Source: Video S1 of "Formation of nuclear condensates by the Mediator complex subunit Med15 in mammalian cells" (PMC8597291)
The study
The authors examine where Med15, a tail-module subunit of the Mediator transcription coactivator complex, is located in mouse and human cells, how it behaves over time, and which parts of the protein matter for this. They use immunostaining, live imaging, photobleaching and chemical or genetic perturbation.

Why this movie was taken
It tests a chemical perturbation on one living cell. The cell is from a human T24 bladder cancer line stably expressing GFP-tagged human Med15 (green, showing where the tagged protein is). 1,6-Hexanediol is an aliphatic alcohol often used to study biomolecular condensates; a low dose, 0.5%, was chosen to limit non-specific effects. It was added at 3:40 and replaced with fresh growth medium at 12:40. Single panel, wide-field fluorescence, 60× oil objective; one frame every 10 s, clock in mm:ss, from 00:00 to 40:30. No scale bar is visible in the frames supplied.

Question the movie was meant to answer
Does the distribution or brightness of GFP-Med15 in the cell change at any point during the recording, and if so how, where and how quickly?

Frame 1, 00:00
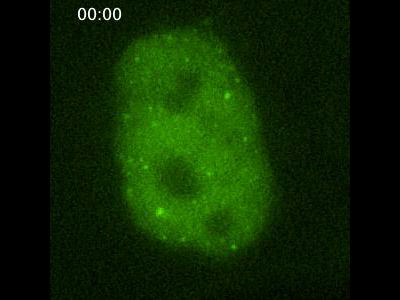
Mediator is a large complex that carries signals from enhancer-bound transcription factors to RNA polymerase II at promoters. Med15 sits in its tail module, which contacts many of those activators. It also has long, glutamine-rich, probably disordered stretches, and in other proteins such regions can hold molecules together through many weak contacts.

In this untreated T24 cell, GFP-Med15 is concentrated in what must be the nucleus, with almost no signal in the surrounding cytoplasm. Most of it forms a diffuse nucleoplasmic pool. Three or so rounded regions contain much less of it and are probably nucleoli, where polymerase I rather than polymerase II works. Against this pool, Med15 also gathers into at least two dozen small foci of unequal brightness. Two are strong, one near the largest presumed nucleolus and one near the nuclear edge, and many of the others also lie toward the edge. The foci could be condensates, clusters bound at particular chromatin sites, or aggregates favoured by expression of the tagged protein; one frame cannot separate these.

Hexanediol, due at 3:40, weakens many weak hydrophobic contacts. If such contacts hold the foci, Med15 should disperse into the nucleoplasm, and washout at 12:40 will test whether it can reassemble. Stably bound or aggregated protein should resist more.

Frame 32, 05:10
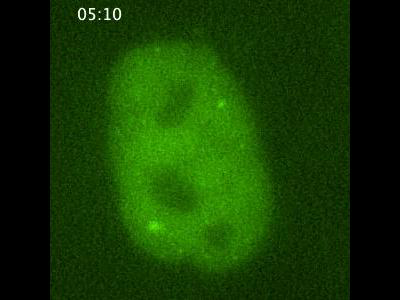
GFP-Med15 leaves most of its small foci almost at once when hexanediol reaches the cell. Before the drug, the foci keep nearly the same positions relative to the nucleoli through 03:20, as expected if chromatin or another nuclear scaffold holds them in place. Focus is lost at 03:30 and back by 03:40, and by then most small foci are already gone. The number that can be resolved falls from about 40 to about 14 and stays there through 05:10, so the loss takes 20 s or less. The two strongest persist, beside the largest presumed nucleolus and near the nuclear edge.

This fits small assemblies held by weak, hexanediol-sensitive contacts. Fixed-cell work found the same direction for another Mediator subunit: MED14 foci fell from about 6 to 0.7 per HCT116 cell in 2.5% hexanediol [PMC7898662]. The survivors may hold more protein, or be more tightly bound or aggregated. The image is slightly softer than before and the plane may have moved, which hides some foci, but softening of this degree would leave about 30, so much of the loss is probably real.

The nuclear outline is about 5% larger from 03:40. The nucleus looks brighter by 05:10 only because the cell-free background has risen; above background, Med15 is slightly lower. It remains nuclear and largely excluded from the nucleoli.

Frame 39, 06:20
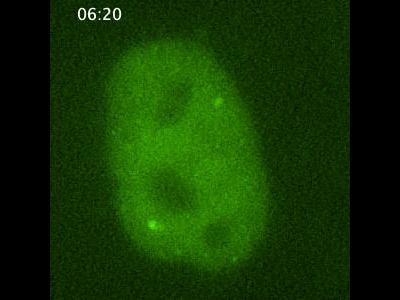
The fast loss of GFP-Med15 from small foci has given way to a near-plateau. 2 min 40 s after hexanediol addition, the two strong assemblies persist beside the largest presumed nucleolus and near the nuclear edge, with no clear progressive shrinkage. Hexanediol is small and should cross membranes quickly, so slow drug entry probably does not explain their survival. At this low dose, the largest condensates could remain if Med15 still exceeds a raised threshold for assembly. Binding to chromatin or aggregation would also protect them.

Not every small focus has gone. A faint one at the nuclear edge beside the smallest presumed nucleolus is visible at 05:20 and 05:30, lost as the image softens, and visible again at 06:20, so focus rather than reassembly probably explains its return.

The nucleus dims abruptly by 06:20, but so does the cell-free background, so this is not evidence of Med15 loss. Med15 remains nuclear, and its nucleolar exclusion is unchanged.

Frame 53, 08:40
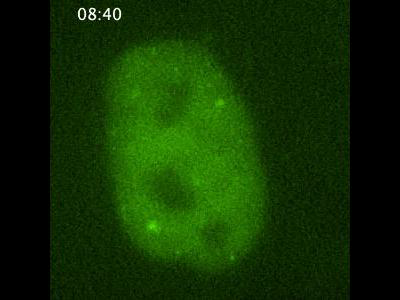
Hexanediol, now present for 5 min, is not dissolving GFP-Med15 assemblies any further. The two strong ones remain beside the largest presumed nucleolus and near the nuclear edge, with no steady loss. The latter looks weaker at 08:40, but it looked much the same at 06:20 and was brighter in between, so this is not clear dissolution.

Several faint Med15 foci are also detectable with the drug still present. One lies at the nuclear edge from about 07:10, and others appear by 08:20 at the border of the largest nucleolus and beside the uppermost one. The small edge focus seen earlier also persists. Resolvable foci creep up from about 14 to about 20, still only half of the untreated number. Some Med15 may be reassembling as the cell adjusts or the effective dose falls, but the image has also sharpened slightly, so a small focal shift could equally reveal foci that never dissolved.

Nucleus and background brighten and dim together, so total Med15 shows no clear change, and nucleolar exclusion holds.

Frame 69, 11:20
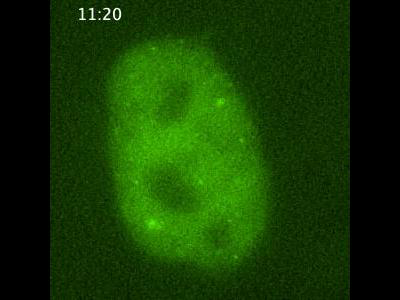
Med15 shows no further dissolution after 7 min 40 s in hexanediol, and small foci are slowly becoming more numerous before the drug is removed. The two strong assemblies persist with only frame-to-frame flicker. From about 10:00, one small focus is visible between the largest presumed nucleolus and the nuclear edge, clearest at 10:30. Another, near the opposite edge, is faint at 09:30 and clear by 10:50. Both are still there at 11:20, so they are not single-frame noise.

About 23-25 foci can now be resolved, against about 14 soon after addition and 40 in the untreated cell. The nuclear outline is now about as sharp as before the drug, so softness no longer explains the shortfall, and the gain may include some re-clustering under the drug. A change of plane probably contributes too, because some foci fade while others appear and the nucleolar outlines change. Either way, foci seen after 12:40 cannot all be credited to washout.

The nucleus brightens along with the cell-free background, so total Med15 shows no clear change.

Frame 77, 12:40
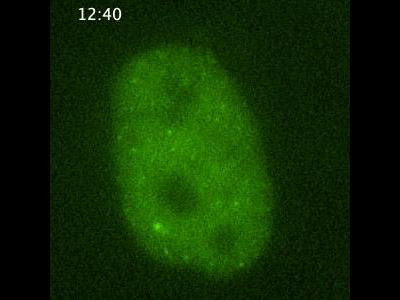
Through 12:30, about 9 min into hexanediol, Med15 keeps about half of its untreated number of foci: both strong assemblies persist, as do the small foci beside the largest nucleolus and at the upper and lower nuclear edges. At 12:40, the moment of washout, the pattern changes within a single 10 s interval. The strong assembly near the nuclear edge all but disappears, while small foci become visible between the two larger nucleoli, between the largest and smallest, and along the lower edge.

Some small Med15 clusters could form that fast, but removing the drug should not dissolve its most resistant assembly. The nucleus has also shifted, the largest nucleolus looks rounder and the uppermost fainter, so the medium exchange has probably brought another plane of the nucleus into view. Those small foci therefore probably existed under hexanediol, surviving or already re-formed. They show that the loss was incomplete, not that it did not happen, since the plane followed until now held far fewer foci than the untreated cell. Recovery is best judged from changes that build up from here, or when the old plane returns.

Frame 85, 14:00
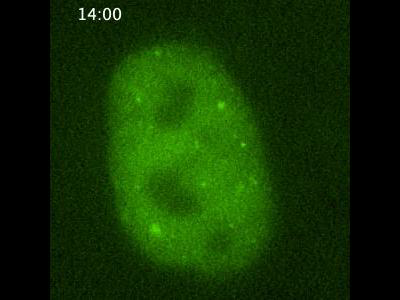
GFP-Med15 begins a modest recovery in the first 80 s after washout, mixed with returning focus. The clearest gain is a small focus near the nuclear edge, below the edge-side strong assembly. It was weak through most of the drug period, and between 12:50 and 13:50 it roughly doubles in contrast to its untreated level, then holds. About 28 foci can now be resolved against about 23 just before washout and 40 in the untreated cell, so Med15 has not broadly re-clustered yet. Residual drug or slow nucleation might delay it.

Other changes are mainly focal. The strong edge-side assembly, nearly missing at 12:40, is faintly back at 12:50 and distinct by 13:20, while the uppermost nucleolus regains its outline, the central foci between the nucleoli vanish and those along the lower edge fade. That assembly therefore probably never dissolved.

Between the uppermost nucleolus and the nearby nuclear edge, a diffuse patch at 13:50 becomes a sharp focus at 14:00. A focus was already visible there at 08:20 with the drug present, so this is weak evidence of new assembly. Nucleolar exclusion is unchanged.

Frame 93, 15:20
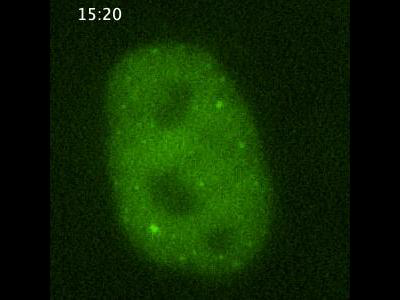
GFP-Med15's recovery is still partial 2 min 40 s after washout, and it has not grown since 14:00. The focus below the edge-side strong assembly holds its untreated contrast throughout, so this gain lasts. The focus between the uppermost nucleolus and the nearby nuclear edge does not persist. It lost definition by 14:10, returned as a faint, elongated patch most evident at 14:40-14:50, then faded and is no longer distinct at 15:20. A cluster moving through the focal plane would explain this better than steady condensation, although a short-lived Med15 cluster is possible.

Both strong assemblies persist without sustained growth; the sharper one beside the largest nucleolus at 15:20 probably reflects focus. Between 15:10 and 15:20, several small foci appear together along the lower nuclear edge as the smallest nucleolus becomes better defined. Similar foci emerged at 12:40, so these probably sit in another plane rather than forming now.

Nucleus and background dim together, giving no evidence of Med15 loss, and nucleolar exclusion holds. Residual hexanediol or slow nucleation could explain why many foci are still missing.

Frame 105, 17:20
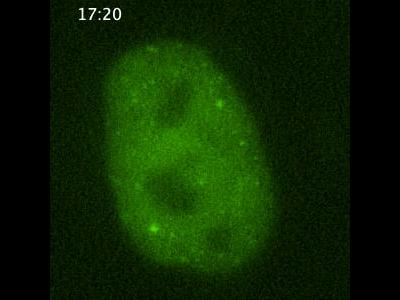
GFP-Med15 holds its partial recovery 4 min 40 s after washout, with about 30 resolvable foci against about 23 late in the drug and 40 before it. Several small assemblies now prove durable. The one near the nuclear edge, below the edge-side strong assembly, stays at a steady contrast from 15:20 to 17:20. Two more, between the uppermost and largest nucleoli, can be followed at nearly constant positions from 15:40 to 17:00; one occupies a place that held a focus in the untreated cell and was blank through most of the drug period. Holding and reusing places suggests that chromatin or another nuclear scaffold tethers them.

Some sites still come and go. A small focus beside the strong assembly nearest the largest nucleolus is visible from 16:20 to 17:00 and then fainter. By 17:20 the pair between the nucleoli and most foci along the lower edge have also faded. Loss at such separate sites fits a slight focal shift better than coordinated dissolution, although real turnover of small clusters is possible.

Both strong assemblies persist without sustained growth, and nucleolar exclusion holds. Med15 is therefore re-clustering slowly and incompletely.

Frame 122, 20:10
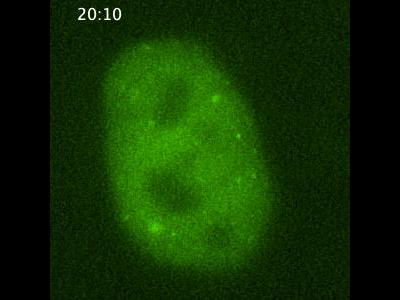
GFP-Med15 stays partly recovered 7 min 30 s after washout, with about 30 foci resolvable at any time, roughly three quarters of the untreated number. Several small assemblies prove long-lived. The one near the nuclear edge, below the edge-side strong assembly, is present throughout. It and the edge-side strong assembly drift together as that side of the nucleus shifts slightly, so both are probably tethered to chromatin or another nuclear scaffold.

The small focus beside the strong assembly nearest the largest nucleolus, faint at 17:20, is back by 17:50 and clear at 19:40-20:10. It probably moved out of focus rather than dissolving.

Other sites do not gain overall. A focus between the upper two nucleoli is clearest at 18:40 and gone by 20:10, as are those at the inner border of the largest nucleolus and along the lower edge. Meanwhile, a faint Med15-poor patch appears between the uppermost nucleolus and the edge, and the strong assembly by the largest nucleolus softens, pointing to another focal shift. Slow turnover of the weakest clusters remains possible. Nucleus and background brighten together.

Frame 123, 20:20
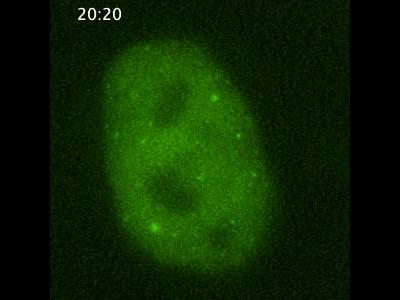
GFP-Med15 shows no net re-clustering in these 10 s. Different small assemblies simply become visible, most likely because the focal plane moved again. Small foci emerge together at the inner border of the largest nucleolus, between it and the uppermost nucleolus, and beside the smallest one. Over the same interval, a focus inside the nuclear edge level with the largest nucleolus is lost, and the one beside the strong assembly there weakens. That strong assembly sharpens, and the Med15-poor patch becomes less distinct. Med15 clusters could form or disperse this fast, but simultaneous gains and losses at separate sites fit refocusing better.

The inner-border focus, which I called gone at 20:10, reappears near a site where one was seen before, so it was probably out of plane rather than dissolved. The edge-side strong assembly and the small one below it persist. The nucleus dims with the background, giving no evidence of Med15 loss, and nucleolar exclusion holds.

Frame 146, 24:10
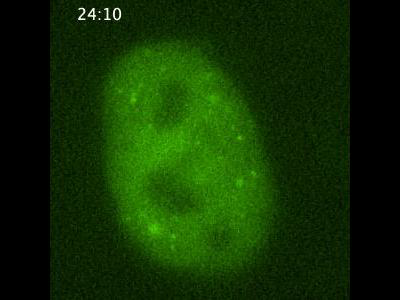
GFP-Med15 shows a slow local gain 11 min 30 s after washout, while its overall recovery stays partial. Between the uppermost nucleolus and the nearby nuclear edge, Med15 is a faint patch at 21:00-21:40, stays visible from 22:20, and is a distinct focus by 24:10. Slow growth at a chromatin-bound site is possible. But this seems to be the site of the candidate I described at 14:00-15:20, so that cluster probably moved out of focus rather than dispersing.

The image softens progressively over this interval. Between 23:30 and 24:10 both strong assemblies blur and the inner-border focus is lost, favouring another plane over dissolution. Resolvable foci fall only from about 30 to 24, still well above the early drug period, when the image was sharper than now. The focus inside the nuclear edge level with the largest nucleolus, lost at 20:20, is back, and a second small one is visible beside the strong assembly there.

The small focus below the edge-side assembly, regained within a minute or so of washout, and nucleolar exclusion persist. Nucleus and background brighten together, so total Med15 shows no clear change.

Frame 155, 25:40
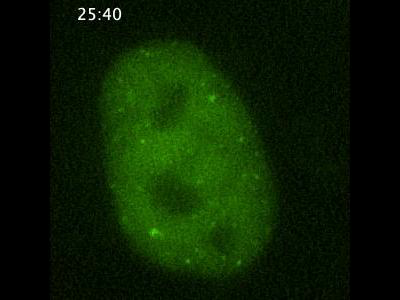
GFP-Med15's recovery becomes obvious at 25:40, 13 min after washout, when foci return across the nucleus as focus sharpens. Until 25:20 the earlier pattern holds: the focus between the uppermost nucleolus and the nearby edge, visible since 22:20, persists without steady growth, as do the one inside the edge level with the largest nucleolus and a small one beside the strong assembly there.

By 25:40 all three are lost or barely detectable. Meanwhile, both strong assemblies sharpen, the smallest nucleolus becomes better defined, and many foci appear, including along the lower edge and between the two larger nucleoli. Several occupy places that held foci in the untreated cell. The switch itself is probably refocusing, since it takes 10-20 s and involves losses too. But equally sharp frames late in hexanediol, and shortly after washout at 15:20-15:40, held fewer and weaker foci, so refocusing has probably revealed clusters that re-formed over the preceding minutes.

Reuse of the same places suggests that Med15 reassembles at preferred sites, probably on chromatin. The small focus below the edge-side assembly and nucleolar exclusion persist. The nucleus dims with the background, giving no evidence of Med15 loss.

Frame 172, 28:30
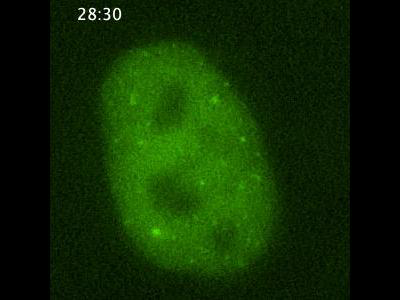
GFP-Med15 is now clustered almost as widely as before the drug, nearly 16 min after washout: about 35-39 foci can be resolved to 27:10, against about 40 in the untreated cell. Many lie where foci lay before hexanediol, as expected if Med15 reassembles at anchored sites on chromatin or another scaffold. Between the uppermost nucleolus and the nearby edge, the focus lost at 25:40 returns as a patch by 26:40 and persists through 28:30. At the inner border of the largest nucleolus, Med15 is again detectable from 26:40, sharp at 27:00, diffuse at 28:00 and compact at 28:30.

The lower-edge foci persist to about 27:30, overlapping with these returning foci, then fade by 28:30, and the number in view slips to just over 30. This gradual exchange suggests the focal plane is drifting again, so the fading is probably not fresh dissolution.

Both strong assemblies and the small focus below the edge-side one persist without sustained growth. Nucleolar exclusion holds, and the nucleus brightens with the background, so total Med15 shows no clear change.

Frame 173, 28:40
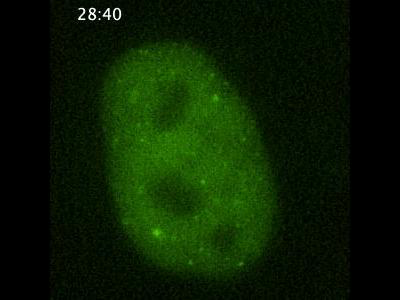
GFP-Med15 shows no net re-clustering in these 10 s, 16 min after washout. Small assemblies again trade places in view. Two compact foci reappear along the lower nuclear edge, where I had described fading by 28:30, and another becomes visible near the edge above the edge-side strong assembly. Meanwhile, the focus between the uppermost nucleolus and the nearby edge softens to a faint patch, and the small one below the edge-side assembly weakens.

Med15 could exchange this quickly, but opposite changes at separate sites again favour a small focal shift, so the lower-edge clusters had probably not dissolved. The inner-border focus at the largest nucleolus stays compact and both strong assemblies remain, consistent with anchored structures.

Nucleus and background dim together, giving no evidence of Med15 loss, and nucleolar exclusion holds.

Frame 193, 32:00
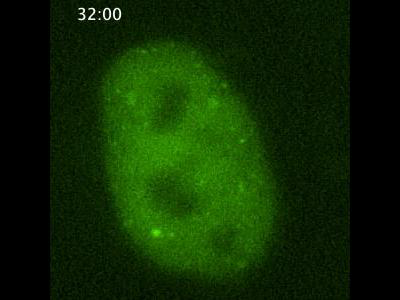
GFP-Med15 keeps most of its regained foci 19 min after washout, with about 30-36 resolvable against 40 before the drug, but shows no further gain here. Its small assemblies again exchange in view, this time over minutes. The lower-edge foci fade progressively from 29:50 and are lost or reduced to a faint haze by 32:00. Meanwhile, the small focus beside the strong assembly nearest the largest nucleolus emerges by 30:20, and Med15 regains a patch between the uppermost nucleolus and the nearby edge, which persists. A focus between the two larger nucleoli is visible from 28:40 to about 31:00, then lost.

From 31:30 the edge-side strong assembly and the inner-border focus spread into soft patches rather than vanishing, while the small focus below the edge-side one stays sharp. Real loosening of Med15 clusters is possible, but a similar exchange occurred by 24:10 and later reversed, so slow focal drift across anchored assemblies at different depths is likelier.

The other strong assembly and nucleolar exclusion persist. Nucleus and background brighten together, so total Med15 shows no clear change.

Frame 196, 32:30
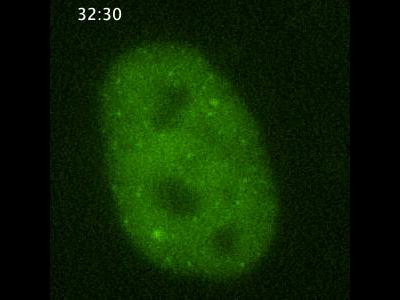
GFP-Med15 foci are about as numerous by 32:10-32:30, nearly 20 min after washout, as in the untreated cell, once the image sharpens again. Most of the change happens within the first 10 s. By 32:10 the edge-side strong assembly is compact again with a smaller focus beneath it, and foci return along the lower edge and between the largest and smallest nucleoli. Meanwhile, Med15 is lost from the patch between the uppermost nucleolus and its nearby edge, from the inner border of the largest nucleolus, and from the small focus beside the strong assembly there, which itself weakens.

Clusters that had faded over two minutes reappearing together in one frame fits refocusing onto anchored structures better than sudden condensation. The step therefore does not time the recovery, but it shows how far Med15 has re-clustered by now. Some turnover remains possible: a central focus between the two larger nucleoli is distinct only at 32:30. The small focus below the edge-side assembly, sharp at 32:00, is barely detectable until 32:30.

Nucleus and background dim together, giving no evidence of Med15 loss, and nucleolar exclusion holds.

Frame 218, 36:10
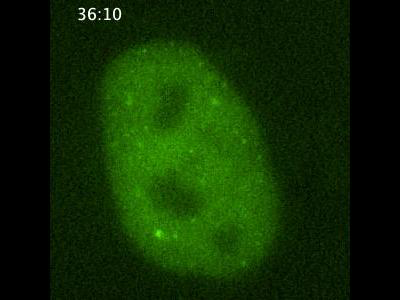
GFP-Med15 remains broadly re-clustered 23 min 30 s after washout. Through about 35:10 the nucleus shows some 40 resolvable foci, as many as before the drug, though the image is also slightly sharper than then. Between the two larger nucleoli, on the side facing the nearer nuclear edge, Med15 is a sharp focus by 33:10. It keeps its place through 35:30, then softens by 36:10. A focus held this place in the untreated cell and was missing under hexanediol, so a cluster has probably re-formed at a site tethered to chromatin or another scaffold. Another focus, at the border of the largest nucleolus facing the nuclear interior, recovers from about 33:20, is clearest from 34:20 to 35:30, then softens.

By 36:10 most lower-edge foci have faded and the edge-side strong assembly has softened, and about 32 foci are in view. Meanwhile, the patch between the uppermost nucleolus and its nearby edge has gradually returned, as has the small focus beside the other strong assembly, which sharpens. Similar slow exchanges preceded 24:10 and 32:00, so repeated focal drift is likelier than coordinated dissolution, although individual clusters may turn over.

Nucleus and background brighten together, so total Med15 shows no clear change, and nucleolar exclusion holds.

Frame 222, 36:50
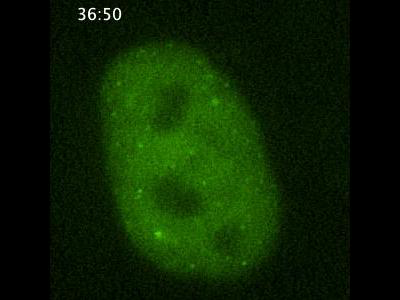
GFP-Med15 keeps its regained foci 24 min after washout, about 35 of them, and most of this exchange again happens within 10 s. By 36:20 Med15 fades from the small focus below the edge-side strong assembly and from the one beside the other strong assembly, and the patch between the uppermost nucleolus and its nearby edge weakens, then fades. Over the same step, a lower-edge focus returns, and the one at the interior-facing border of the largest nucleolus sharpens. That repeats the abrupt switches at 25:40 and 32:10, favouring refocusing onto persistent clusters.

A slower change follows. On the edge-facing side of the largest nucleolus, Med15 again resolves from a blur into two neighbouring small foci by 36:40-36:50, while the focus between the two larger nucleoli sharpens at its former site. A similar pair was visible there at 33:30-34:40, so reuse of known positions by tethered clusters is likelier than fresh condensation.

Both strong assemblies and nucleolar exclusion persist. Nucleus and background dim together at 36:20, giving no evidence of Med15 loss.

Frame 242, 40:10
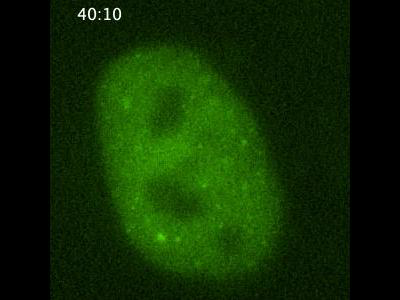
GFP-Med15 remains broadly re-clustered 27 min 30 s after washout, with about 35 resolvable foci, but one of its two strong assemblies drops out of view. The edge-side one is compact at 37:20, softens by 38:00, is only a faint patch by 39:00 and can no longer be distinguished by 39:40-40:10. With the drug long gone, a direct hexanediol effect is unlikely. Med15 could be dispersing there, but other sites shift over the same minutes. The patch between the uppermost nucleolus and its nearby edge returns by 38:00 and tightens by 39:40, the small focus beside the other strong assembly is back by 38:00, and the lower-edge foci and the focus between the two larger nucleoli fade by 40:10.

This again fits slow focal drift across anchored assemblies. The edge-side assembly was also lost at 12:40 and returned, but its return is not seen here, so real dissolution remains open.

The other strong assembly, the interior-facing focus at the largest nucleolus and nucleolar exclusion persist. Nucleus and background brighten together, so total Med15 shows no clear change.

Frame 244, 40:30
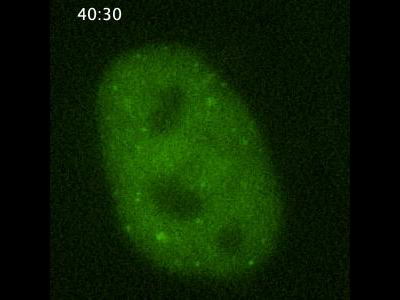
GFP-Med15's edge-side strong assembly, which I left open as possibly dissolved at 40:10, is faintly back by 40:20 and distinct at 40:30, so it had probably moved out of focus rather than dispersed. In the same 10 s, Med15 foci return along the lower edge and between the two larger nucleoli. Meanwhile the patch between the uppermost nucleolus and its nearby edge fades, as does the small focus beside the other strong assembly, which itself softens. Rapid local condensation is possible, but this repeats the earlier abrupt switches between persistent, probably tethered clusters.

The movie therefore ends, nearly 28 min after washout, with both strong assemblies, some thirty small foci and intact nucleolar exclusion, close to the untreated pattern. Med15 lost about two thirds of its resolvable foci within 20 s of hexanediol and regained most of them after it was removed, often at the same places. Focal shifts blur the exact size of the loss and the timing of the return, but do not account for either. Nucleus and background dim together at 40:20, giving no evidence of Med15 loss.

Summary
Med15 links enhancer-bound activators to RNA polymerase II through Mediator. In this T24 cell, GFP-Med15 forms a diffuse nuclear pool, is largely excluded from the presumed nucleoli, and gathers in about 40 resolvable foci, two of them strong (00:00-03:20). When hexanediol was added, most small foci were gone by the first sharp frame (03:40), leaving about 14, as expected if weak contacts hold them. Both strong assemblies survived. Foci then crept back to about 23 by 10:00-12:30, with the drug still present.

After washout (12:40) recovery was gradual. One edge focus regained its untreated contrast by about 13:30, about 30 foci were resolvable at 15:00-20:00, and 35-40 from 25:40, many at their former places. Superimposed on this, groups of foci traded places slowly and then abruptly as focus drifted and was reset. At 40:30 both strong assemblies and some thirty small foci remain.

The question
Yes. GFP-Med15's distribution changes: about two thirds of its resolvable foci disappear within 20 s (03:20 versus 03:40), while the strong assemblies, nuclear localisation and nucleolar exclusion persist. Focus changed as the drug was added, but softening to the same degree would leave about 30 foci, so much of the loss is probably real.

The foci return slowly: comparing equally sharp images, about 14 in early drug, 23 before washout, 29 at 15:00-20:00 and 34 from 25:40, against 41 untreated. The steps at 12:40, 20:20, 25:40, 32:10, 36:20 and 40:20 are mostly refocusing and do not time the recovery. Another cell of this line, in the companion movie, also lost foci on 0.5% hexanediol, stayed low for nearly 12 min and regained them within about 2 min of replacement with 20% serum medium. Total Med15 shows no clear change: above background, the nucleus dims about 14% as its outlined area grows about 15%. Without a mock medium exchange, drug cannot be fully separated from handling.

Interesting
1. Med15 foci seem to re-form at the same sites. One between the two larger nucleoli is clear before the drug, absent under it, and back by 15:40 and again from 25:40. Those along the lower edge and the one below the edge-side assembly also recur. Chromatin may anchor them; confidence is moderate. Test by fast z-stacks with a labelled chromatin locus.

2. The two strong assemblies resist hexanediol, keeping about 80% of their contrast, and one stays beside the largest nucleolus throughout. They could be larger condensates, stably bound clusters or overexpression aggregates. Persistence is fairly certain, its cause unknown. Test by photobleaching each class, using endogenously tagged Med15, and co-staining other Mediator subunits and polymerase II.

3. The nucleus becomes about 15% larger in outline between 00:00 and 40:30: about 5% by 03:40, a slight shrinkage under hexanediol, then growth after washout. The cell could be spreading or its nucleus swelling, flattening or rotating; confidence in the cause is low, because focus affects the outline. Volume imaging with a nuclear-envelope marker and mock exchanges would test this, and show whether Med15 concentration changes.

